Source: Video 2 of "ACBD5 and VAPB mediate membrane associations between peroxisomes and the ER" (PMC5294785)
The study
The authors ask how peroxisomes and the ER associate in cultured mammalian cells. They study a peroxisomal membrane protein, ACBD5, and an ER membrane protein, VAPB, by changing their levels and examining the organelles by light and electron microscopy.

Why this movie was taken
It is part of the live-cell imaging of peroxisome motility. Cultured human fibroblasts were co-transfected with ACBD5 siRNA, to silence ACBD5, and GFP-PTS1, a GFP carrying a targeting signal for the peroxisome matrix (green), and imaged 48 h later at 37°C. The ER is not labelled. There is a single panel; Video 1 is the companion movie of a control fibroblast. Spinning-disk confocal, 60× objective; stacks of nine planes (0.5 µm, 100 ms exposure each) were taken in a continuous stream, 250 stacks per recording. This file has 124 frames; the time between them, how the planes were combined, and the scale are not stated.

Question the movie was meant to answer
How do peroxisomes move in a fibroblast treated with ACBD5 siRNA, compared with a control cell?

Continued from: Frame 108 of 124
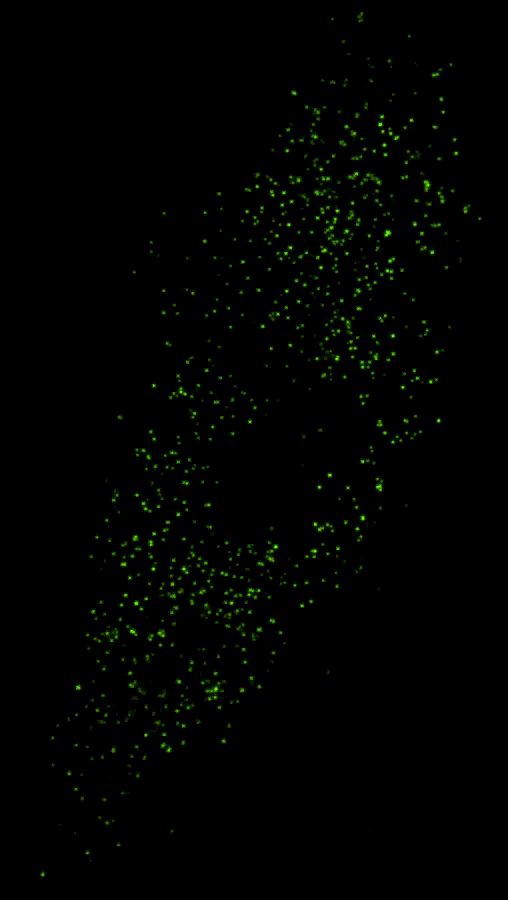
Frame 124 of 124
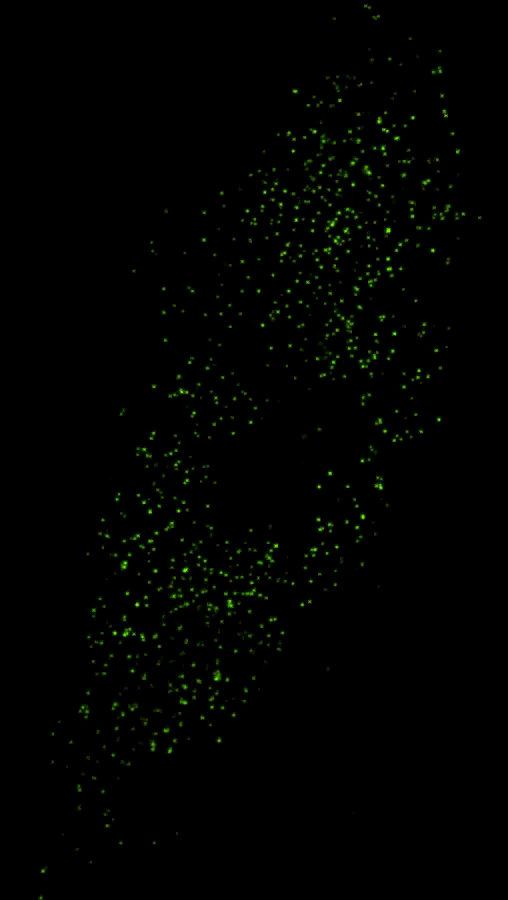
The clearest directed run of the recording comes in the process toward the tapering tip. A peroxisome that had kept to one small area for about 100 frames heads outward from about frame 115, passes close beside the resident tip peroxisome at frame 118, covers about nine diameters between frames 117 and 120, hesitates at 121 and continues until it reaches the edge of the field. A long rest, a fast outward run and a pause fit release followed by microtubule transport, probably by kinesin if plus ends point to the tip; no track is labelled. The resident does not follow, so the process itself is not sliding.

Elsewhere peroxisomes keep exchanging neighbours. The compact knot in the restless lobe loosens by frame 113, its neighbourhood is open at 116, and a tight group is back at almost the same site at 119–124, which again points to local structure rather than adhesion. On the lateral flank, peroxisomes form a file around frames 116–121; by 124 only a short, tight row remains. The isolated marginal peroxisome reverses at least part of its outward shift by frame 111 and then stays nearly still.

Peroxisomes along the nucleus stay anchored and the overall distribution is unchanged. ACBD5 siRNA has therefore not freed all of them, but single long-resting peroxisomes can still depart on a long run.

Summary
GFP-PTS1 marks more than 700 peroxisomes, nearly all as discrete puncta. From other work, ACBD5 tethers them to ER VAPB, while microtubule motors carry a minority on long runs. Mobility is strongly regional throughout. Peroxisomes around the presumed nucleus, on the sparse flank and in the nuclear half of the lobes mostly hold their places, while those in the outer parts of both lobes exchange neighbours from frame to frame. Marginal peroxisomes make short, persistent moves in opposite directions (frames 7–15), probably motor-driven, and others rest, step and rest again (15–20). Groups gather and disperse repeatedly, some at similar places (53–76, 92–108, 113–124). Late on, a long-resting peroxisome runs outward along the tapering process to the edge of the field (115–124).

Restrained peroxisomes in all regions also shift slowly the same way, by three to four diameters between frames 1 and 124 in the cell body and somewhat more near the ends. Stage drift or movement of the whole cell could cause this. "Fixed" therefore means fixed relative to neighbours. This shift explains much of the resident tip peroxisome's displacement, but not the late run past it. Within the cell, the distribution shows neither perinuclear collapse nor outward spread.

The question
Peroxisomes in this ACBD5 siRNA-treated fibroblast are clearly more mobile than those in the control fibroblast of Video 1. After removing the common drift, about 68% of positions are still occupied within half a diameter one frame later, against about 96% in the control; after ten frames the values are about 43% and 75%. Even ten frames in the control displace fewer peroxisomes than one frame does here, so a modest difference in the unstated frame interval could not explain the gap. Over three frames, only about a quarter of peroxisomes here lie in regions where at least 80% hold their places, against about four-fifths in the control. The extra movement is mainly local reshuffling in the outer lobes, with occasional short runs (7–20) and at least one long one (115–124); there is no net redistribution (1 versus 124). Around the nucleus, peroxisomes are nearly as still as in the control.

This agrees with reports that ACBD5 knockdown reduces peroxisome–ER contacts and increases peroxisome motility in human fibroblasts [PMC6307868], but these are one cell each. The movies show neither the remaining ACBD5 nor the ER, so they cannot show that lost contacts cause the difference. Dense neighbours in the outer lobes cannot be followed reliably, and without a frame interval or scale, speeds cannot be given. Drift-corrected tracking of many control and silenced cells, with measured knockdown and siRNA-resistant ACBD5 rescue, would be needed.

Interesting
1. Mobility is regional in the silenced cell: over three frames roughly 80–90% of peroxisomes near the nucleus hold their places, but only about 10–20% in much of the outer lobes, whereas the control is quiet almost everywhere apart from parts of its margins. Residual ACBD5, other tethers or crowding near the nucleus, or more tracks outside it, could explain this. Confidence: high for the pattern in these two cells, low for mechanism. Test: map mobility against ER contacts and microtubules in ACBD5 knockout cells, with and without VAPB depletion.

2. Peroxisomes in the restless zones favour the same places over time: occupancy maps from separate quarters of the recording resemble each other more than when displaced by a few diameters. Crossing microtubules, ER pockets or a few confined residents could cause this, and overlap in depth could exaggerate the gatherings. Confidence: moderate to high for recurrence, low for cause. Test: track in 3D with tubulin and ER labels, and add nocodazole.

3. Some long-stationary peroxisomes suddenly leave. One of the nuclear-edge pair swings past its partner at frames 77–78 and creeps on until 84, and the one in the tapering process runs outward from 115 after resting for about 100 frames. This could be loss of an attachment, or motor capture overcoming it. Confidence: high for the events, low for cause. Test: fast two-colour imaging with an ER label and acute motor inhibition.

